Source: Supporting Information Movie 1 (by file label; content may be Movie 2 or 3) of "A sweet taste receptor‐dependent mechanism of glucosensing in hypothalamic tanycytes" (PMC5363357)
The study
The authors image calcium in tanycytes, glia-like cells lining the third ventricle, in acute rodent brain slices, and test how they respond to glucose and non-nutritive sweeteners. Each tanycyte has a cell body at the ventricle and one long process running into the hypothalamus.

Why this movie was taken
Unsure. The text says Movie 1 is a parasagittal slice viewed onto the ventricular surface, with glucose or the sweetener RebA applied. These frames instead show a bright band with thin lines leading from it, more like Movies 2 and 3: slices from adult male C57BL/6 mice whose tanycytes express the calcium sensor GCaMP3 from an adenovirus (brighter when calcium rises). The stimulus in those movies is not stated. If it is Movie 1, the indicator is probably the dye Fura-2. Single panel, 60x objective; colours appear to code signal, from blue (low) through green to red (high). No clock or scale bar; frame interval not given.

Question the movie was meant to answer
Does calcium change in tanycytes during the recording, where, and does any change spread?

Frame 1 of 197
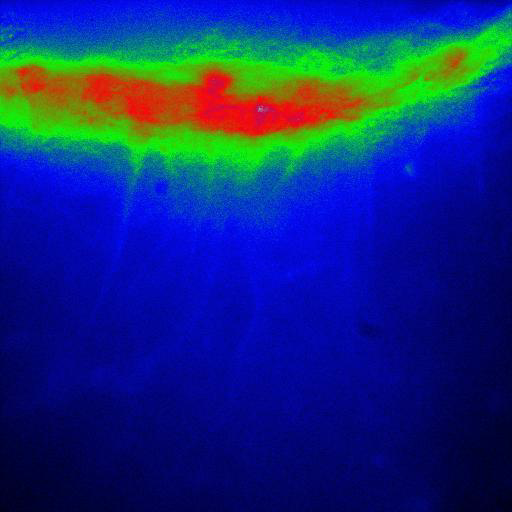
Tanycytes line the wall of the third ventricle, packing their cell bodies side by side against the cerebrospinal fluid, and each sends one long process into the hypothalamus. This lets them sample the fluid and potentially pass information to tissue near neurons that control feeding and energy balance. In other work, glucose or ATP at the cell body raises tanycyte calcium, with released ATP acting on P2Y1 receptors to empty internal stores, and the signal can pass to neighbouring cells. The experiment asks whether calcium rises here, where it starts, and whether it travels along the wall or down the processes.

At the outset the cell-body layer gives by far the strongest signal, and several slender processes leave its parenchymal side and fade with depth. That layout suits GCaMP3-expressing tanycytes seen side-on better than a view onto the ventricular surface, though the indicator is not confirmed. The layer is uneven, with a few especially strong patches that could be cells with higher resting calcium, but more sensor, or cells overlapping in depth, would look the same. The processes probably look faint largely because they are thin and hold little sensor. This frame therefore sets a baseline, and only change from it can show calcium activity.

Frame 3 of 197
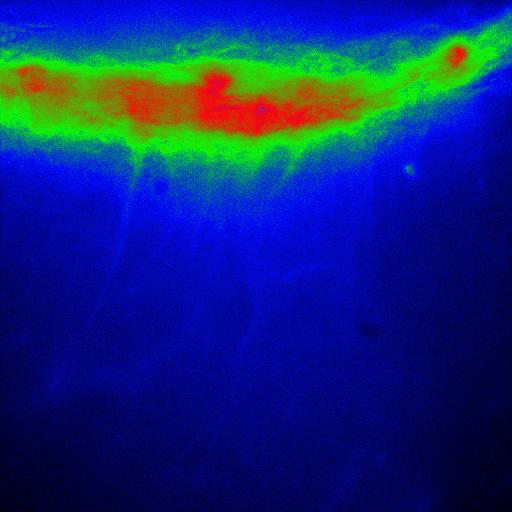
Individual tanycytes appear to be changing their calcium independently. One cell or small group in the wall loses its strong signal between the first two frames and stays low, while a compact cell body far along the wall, where it curves, brightens step by step. Bleaching would dim both, so the opposite changes suggest calcium being cleared in one place and rising in another, though a slight focus shift could contribute. If so, the first frame was not a resting baseline: the fading patch was probably caught late in a calcium rise, with pumps then returning calcium to stores or out of the cell.

Tanycytes between these two sites show no advancing rise, only slight dimming that could be bleaching, so nothing indicates a wave along the wall. One long process can now be followed somewhat deeper, but the change is too faint to establish calcium travelling down it. With no stimulus marked, the activity could be spontaneous or evoked.

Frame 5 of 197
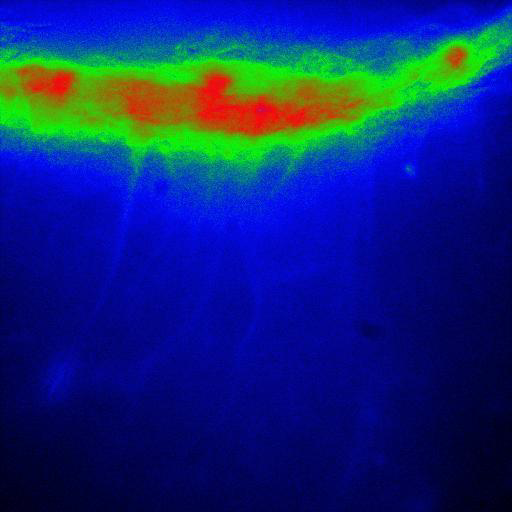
A second tanycyte now raises its calcium, while the one at the curve of the wall passes its peak. Far along the layer from the curve, a compact cell body brightens slightly and then strongly within two frames, and its immediate neighbour brightens less. The curve cell holds its signal, then weakens. A fast rise in one cell beside little change in the rest of the layer suggests release from internal stores, though calcium entry would look the same. The dimming at the curve probably reflects pumps clearing calcium. The neighbour's small gain could be ATP or gap-junction coupling, or merely scattered light from the brighter cell.

Two deep sites are active as well. A faint patch roughly in line with the longest process brightens in the last frame; it could be a distal ending or a separate glial cell, and the process between shows no clear advancing signal. Beneath the curve-side half of the layer, a very faint elongated structure brightens in its deepest visible part first and then progressively nearer the wall between frames 3 and 5. This is a possible calcium rise moving along a process toward the wall, though it is close to the background here and reaches no cell body. The central tanycytes only dim slightly, again arguing against a wave along the layer.

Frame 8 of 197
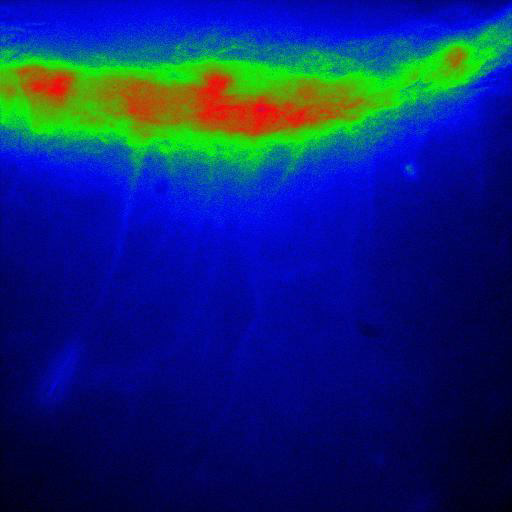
The second tanycyte reaches its calcium peak and begins to recover: its cell body is strongest just after the previous frame, then weakens over the next two. Release from stores has probably slowed enough for pumps to lower calcium. Its immediate neighbour still looks nearly as strong by the end, but mainly because its resting signal was already high. Its own gain is only about a sixth of the active cell's, and it falls in step with that cell, so scattered light remains a good explanation and coupling by ATP or gap junctions remains a guess. The curve cell keeps declining, so its calcium is clearing more gradually.

The deep parenchymal signal persists and becomes a clearer, elongated streak roughly parallel to the longest process. Its shape would fit a distal process or ending, perhaps along a vessel, but a separate glial cell is still possible. The process shows no advancing rise toward it, and the central tanycytes hold steady, so activity remains local rather than spreading along the wall.

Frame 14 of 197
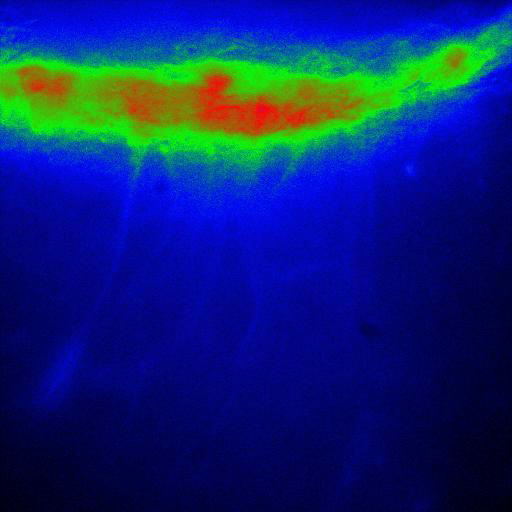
The paired tanycytes far from the curve are now both clearing calcium. The cell nearer the centre of the layer loses more signal, and its neighbour falls more slowly, dimming stepwise over several frames. The decline is much slower than the rise, as expected if release ends and pumps refill the stores, with sensor kinetics adding some lag. The central tanycytes barely change, so bleaching alone cannot explain the fading, and no rise has passed to them. The curve cell has nearly levelled off.

The longest process now shows more clearly along its lowest part and runs almost continuously into the deep streak, which strengthens the case that the streak is its distal portion or ending rather than a separate cell. Because the streak brightened first and the cell body shows no matching rise, calcium may have risen locally at depth, but a slight focus shift could also reveal the process. Beneath the curve-side half of the layer, the elongated structure active near frame 4 rises again at frames 13 to 14. Its deepest visible stretch lights first while the part nearer the wall is still at rest, so the rise starts far from the cell bodies, in a process or another glial cell. A small parenchymal spot near the curve dims.

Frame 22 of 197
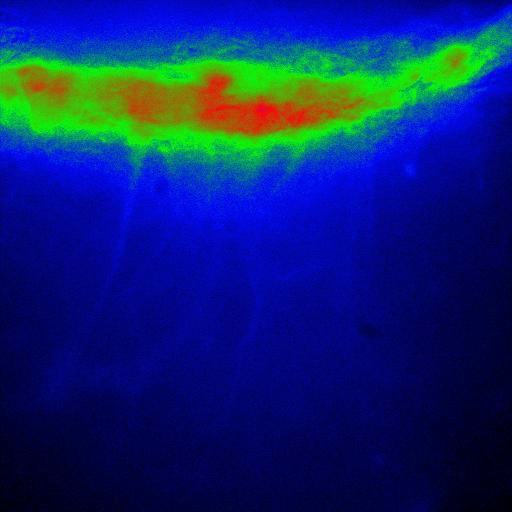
A calcium rise travels along a deep process toward the wall but does not reach it. Beneath the curve-side half of the layer, the stretch that lit at its deepest part at frame 14 brightens nearer the wall by 15, ends in a spot at its shallow end at 16 and is dark by 18. Ordered brightening along one structure fits regenerative release from stores, each stretch triggering the next. It could be the distal part of a tanycyte process or another glial cell. In stimulated tanycytes, calcium has been seen travelling along the process in the other direction, away from the cell body (PMC7322081).

The streak near the longest process behaves differently: it fluctuates in place, then falls steeply over the last few frames. Because the upper process and nearby fine structures stay visible, a general focus shift is unlikely, and bleaching would not dim one site so abruptly, so this was probably a local rise that pumps ended. The lower process remains faintly traceable as the streak disappears, which weakens the case for the streak being its ending.

At the parenchymal edge of the central layer, a small spot pulses around frame 18 and recovers by 21. The paired, central and curve tanycytes otherwise change little, and nothing links the wall with the deep sites.

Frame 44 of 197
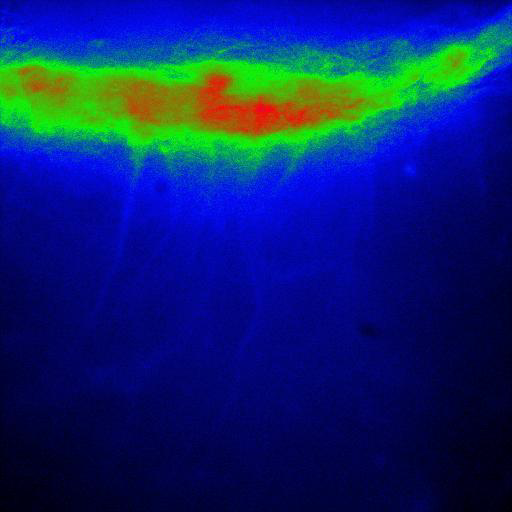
The pair of tanycytes far from the curve fires a second calcium transient, in two steps. The cell nearer the centre of the layer stays low until frame 32, jumps within one frame to a shoulder, climbs to a higher peak at 36 to 37 and is back near its starting level by about 42. A repeat in what appears to be the same cell would fit stores that were refilled and could release again, though repeated calcium entry is possible. The rise is again faster than the recovery, and the return to rest argues against lasting calcium overload. Part of the neighbour peaks at 33 and falls while the first cell climbs further. Scattered light should have followed the brighter cell, so the neighbour probably has a small rise of its own, through coupling or a shared trigger.

A soft, out-of-focus patch in the parenchyma beside the root of the longest process also brightens over frames 33 to 37, but nothing is seen passing between it and the pair.

Beneath the curve-side half, the deep process carries two more rises toward the wall, near frames 26 and 40. Both fade partway, so the process evidently can start a rise at depth without sustaining it. Tanycytes closer to the centre and at the curve stay nearly steady.

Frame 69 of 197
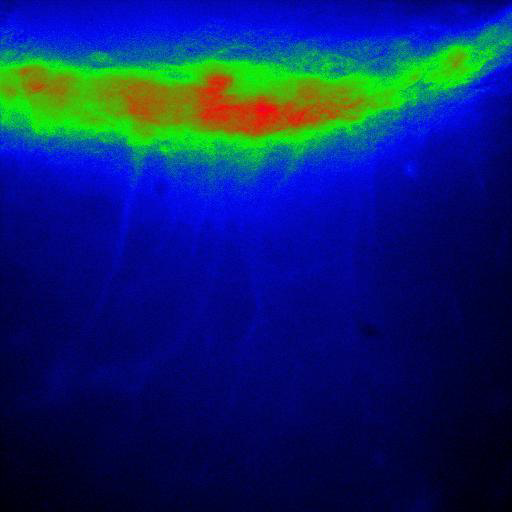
The paired tanycytes far from the curve enter another bout of calcium activity, larger than the last. The cell nearer the centre rises by frame 48, eases slightly, climbs to a much stronger peak around frame 55, then falls back to near its starting level by about 66. Two rises with only partial recovery between them suggest renewed release before pumps had finished clearing the first, probably from stores, though repeated entry would look similar. The return to baseline again argues against damage or overload.

Two deep sites are active in the same few frames. Beneath the curve-side half of the layer, a rise enters the visible part of the deep process at 52 to 53, advances toward the wall and lights its shallow end at 55, then clears by 57. Unlike the rises near 26 and 40, it runs the whole visible length, but it stops well short of the cell bodies. The streak in line with the longest process climbs from about frame 51, peaks near 58 and fades by 64, a repeat at the same place without visible travel. The longest process shows no clear pulse and joins the wall some distance from the pair, so a shared trigger or chance is as plausible as a link. Central and curve tanycytes stay nearly steady, and nothing spreads along the wall.

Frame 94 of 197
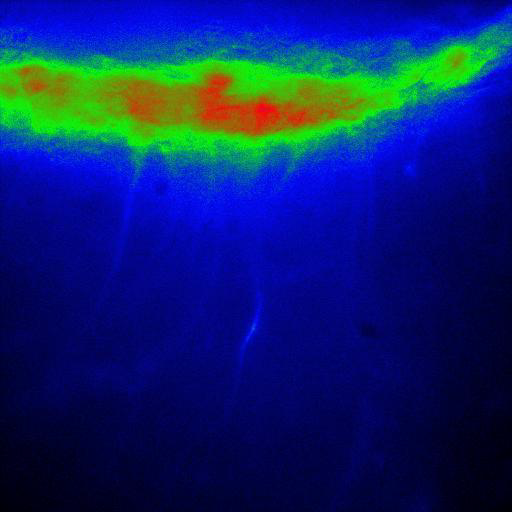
A slender process beneath the centre of the layer now produces its own calcium event, and the signal spreads along it both ways. A spot midway along it flickers weakly at frames 77 and 81, then a short length lights within one frame at 82. Over the next ten frames the signal pulses, with dips at 84 and 89, and each later pulse reaches further toward the wall and further into the parenchyma. By 92 the lit length has more than doubled; by 94 it has begun to shrink back. A weak start, a steep rise and outward spread fit local release recruiting neighbouring stores, though entry could also contribute. Neighbouring processes hardly change, which argues against a focus shift.

The spread stops well short of the wall, and the central cell bodies toward which the process heads stay steady. If it belongs to a tanycyte, the process can probably signal without its soma; another glial cell's process remains possible.

Beneath the curve-side half, the deep process again carries a rise toward the wall at 74 to 77, reaching its shallow end, and another begins at depth at 92. The streak near the longest process brightens at 71 to 73 and 77, then fades by about 90 without any rise in the paired wall cells, which weakens the link suggested by their earlier coincidence.

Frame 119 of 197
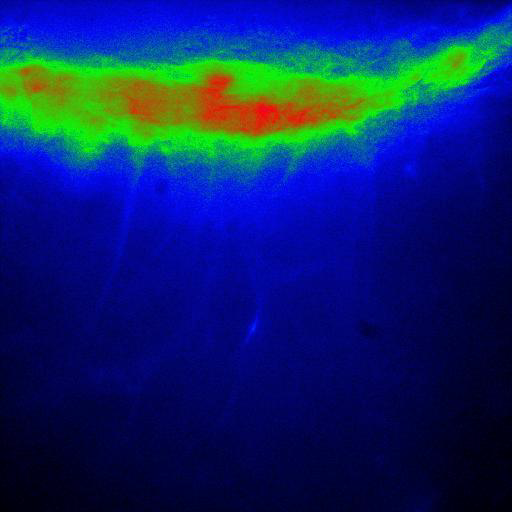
A new group of tanycytes, or cells just beneath them, raises calcium on the parenchymal side of the wall, between the root of the longest process and the end far from the curve. Signal there is low through frame 110, jumps at 111, stays high from 112 to 116 and is falling by 119. Its broad, soft outline suggests cells partly out of focus. The adjoining long process shows no matching pulse, so the rise stays local.

Four separate sites brighten close together near frame 100. The small parenchymal spot near the curve and the core of the active process rise first, at about 99; a spot on the parenchymal side of the central layer follows abruptly at 102, with the deep streak near the longest process. The central spot is back down by 107 and the curve spot by 106, while the process core stays raised. The rest of the layer is steady and the sites do not rise in unison, so a lamp flicker is unlikely. The process heads toward the central spot, so one cell might have signalled at both ends, but no signal links them, and a shared trigger or chance is equally possible.

Beneath the curve-side half, the deep process carries a rise toward the wall that begins just before this interval and another at 110 to 112. Both fade before the shallow end.

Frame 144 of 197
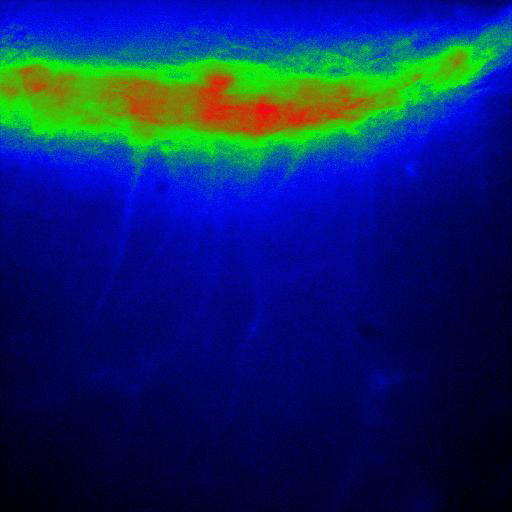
The slender process beneath the central layer fires again at the same short stretch. Its core is still raised from the earlier activity, climbs sharply to a peak around frame 127, falls by 131 and is nearly back to its resting level by 144. A repeat at one fixed spot suggests a local hot spot, perhaps a cluster of stores or entry channels, that recharges between events. This time the lit length grows less, and no rise reaches the wall. The broad rise on the parenchymal side of the wall, far from the curve, clears by about 128 without reaching neighbours.

Towards the curve, a small site at the parenchymal edge of the layer pulses around 119 to 123 and more strongly at 131 to 134. A broad, mottled stretch of the layer beside it then brightens slowly from about 133 to 144. This could be calcium rising in several tanycytes, some out of focus, but a change of focus there would look similar.

Beneath the same half, the deep process carries another rise toward the wall: it is lit at depth at 142, further up at 143, and at its shallow end at 144, where a short branched patch appears. The direction is from the parenchyma toward the ventricle, and the branched outline would fit another glial cell or a tanycyte ending.

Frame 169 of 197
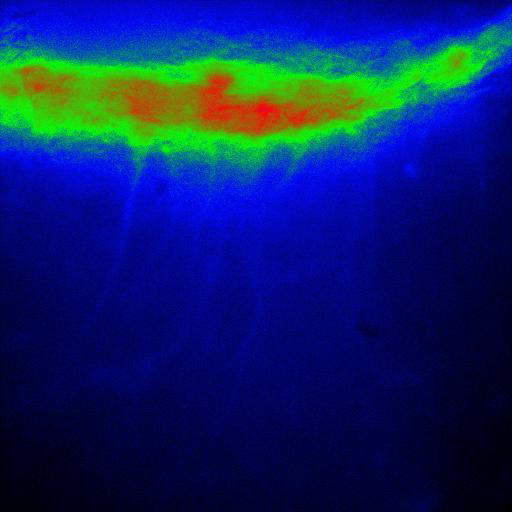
A tanycyte, or small group, in the central layer fires a brief calcium transient on its ventricular side. It starts at frame 155 at the end nearer the root of the longest process, extends a short way along the ventricular face toward the centre by 156, peaks at 157 and is back to its starting level by 161. A rise and clearance this fast fits a short burst of release or entry ended promptly by pumps. The extension over about two frames could be calcium crossing one cell or recruiting the next; cells further along do not follow, so it is not a wave along the wall. The site lies on the opposite face of the layer from the central spot seen near frame 102, so it is probably a different cell, and the slender process beneath does not fire with it: its hot spot is fading into the background.

Tanycytes between the centre and the curve hold their raised signal until about 148, then lose it over the next five frames, and the cell at the curve follows the same course. Their calcium was probably raised and is now being cleared, although tissue or focus movement could contribute.

The deep patch on that side is gone by about 147, as the rise that had travelled up the deep process ends at its shallow end. No signal continues from it toward the wall, and no new rise follows in this interval.

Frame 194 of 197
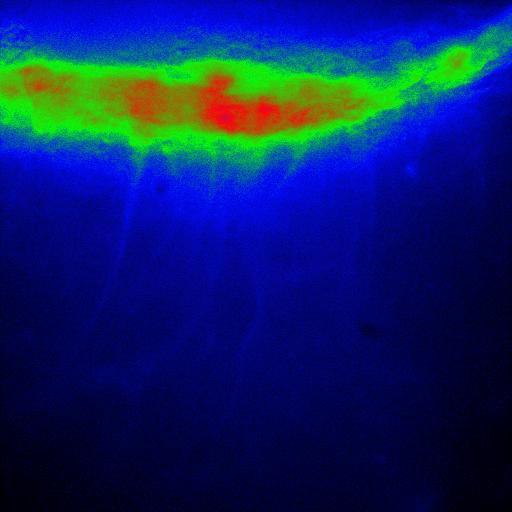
Two groups of tanycytes in the wall raise calcium close together in time but with different courses. A compact cell body on the ventricular side, above the root of the longest process, is quiet until frame 182, climbs to a peak within three frames and then declines over many, to about half by 191 and to about a quarter of its rise by 194. Release or entry was evidently brief, with pumps needing longer to clear it. A central group nearer the parenchyma begins to rise from about 181, holds a first step near 187 and is climbing again at 194, so its release or entry outlasts that of the first cell.

The layer between them stays nearly steady and the central rise begins before the first cell peaks, so ATP or gap-junction coupling remains a guess and chance timing is possible. The longest process shows no clear pulse below the first cell. Just before, a small spot at the parenchymal edge of the central layer pulses at 177 to 181.

After about 40 frames of rest, the deep process beneath the curve-side half also carries a rise toward the wall: it lights at depth at 183, reaches its shallow end at 185 to 186 and clears by about 190. Its return along the same path favours a recurrently active process or glial cell, but nothing passes on to the wall.

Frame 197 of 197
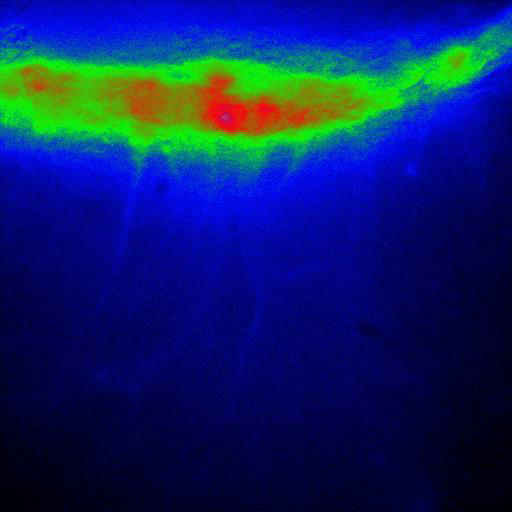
The central group of tanycytes near the parenchymal side of the wall is still raising its calcium as the recording ends. Its core is markedly stronger at 196 and 197 than at 194, so release or entry is evidently still outpacing the pumps, and this rise is slower than the three-frame climb in the tanycyte above the longest process. The recording stops before any recovery, so its full duration is unknown.

The gain stays within one compact core. The adjoining cells toward the curve hold nearly steady, as do the rest of the layer and the deep sites, and no pulse enters the processes below. Across the movie, calcium changes repeatedly in single cells, small groups and stretches of process. Spread does occur, but only within the parenchyma or over short distances: one deep process repeatedly carries rises toward the wall without reaching it, and one slender process spreads a signal both ways from a hot spot. No wave crosses the wall and nothing is seen passing between wall and depth. With no stimulus marked, this could be spontaneous or evoked.

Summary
Tanycytes line the third ventricle with their cell bodies and send single processes into the hypothalamus, an arrangement that could let them sense the fluid and signal to deeper tissue. The signal here probably reports calcium through GCaMP3, though the indicator is unconfirmed. Times are frame numbers because no interval is given.

One wall patch and a cell at the curve were already changing by frame 3. A pair of tanycytes far from the curve rose around frames 5–8, at 33–37, and again to a strong peak near 55, recovering each time. Other wall groups rose near 102, 112, 157 and 185, and a central group was still rising at 197. A short stretch of process beneath the central layer fired at 82–93, 99–103 and 127. A deep streak near the longest process flared in place (5–20, 58, 71–77, 102). Beneath the curve-side half, a deep process carried about ten separate rises toward the wall. Release from stores or calcium entry, followed by clearance by pumps, probably shaped these events. Most of the layer stayed steady or dimmed slowly, probably through bleaching.

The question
Calcium very probably changes: frame 8 shows the raised pair that is back down by 69, and 197 shows a central rise absent at 144. Opposite changes in different cells and repeated returns to baseline are hard to explain by bleaching or focus alone. Changes occur in single cells or small groups, in one process and at deep sites.

Some changes spread, but not along the wall. In the curve-side deep process the front moves toward the ventricle each time (14–16, 53–55, 142–144 and 183–186 are clear), and stops short of the cell bodies. In the slender central process the lit length more than doubles in both directions from 82 to 92, again without reaching the wall. One wall transient extends a short way along the ventricular face (155–157). No wave crosses the layer, and nothing passes between wall and depth.

Supporting Movie 2 shows the same field and opens almost exactly where this movie ends. In it, a far larger rise recruits most of the layer within about eight frames and runs down the longest process from its root over about five. Those routes can therefore carry calcium and would have been visible, so their silence here is informative. This movie is probably ongoing activity before that response, but neither movie marks a stimulus, so neither can show whether glucose or a sweetener caused anything.

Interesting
1. One deep process sends repeated rises toward the wall (near 4, 14, 26, 40, 54, 76, 93, 111, 143, 184). Some fade partway and others run its visible length, and the gaps grow from about 10 to about 40 frames. Stimulated tanycytes instead send calcium down the process, away from the cell body (PMC7322081), so this could be input from an ending on a vessel or neuron, both known tanycyte contacts (PMC7818493), or a different glial cell. I am confident of the direction and repetition, not of the identity. Filling single cells and imaging deeper tissue would test it.

2. One stretch of process fires repeatedly (82–93, 99–103, 127) without a consistent rise in the central cell bodies. It may be a semi-independent signalling compartment, as in Müller glia, whose side processes can signal without the stalk (PMC8806189). I am fairly confident of the repetition, but not that it belongs to a tanycyte. Sparse labelling with faster imaging, then emptying stores or removing external calcium, would test this.

3. Wall transients differ in duration: the cell near 157 recovers within four frames, the one near 185 takes ten or more, and the central group climbs from about 181 to 197. This could reflect different tanycyte subtypes, or different balances of release and clearance. I am confident of the difference, but not its cause. Longer recordings with P2Y1 or gap-junction block and subtype markers would separate these.

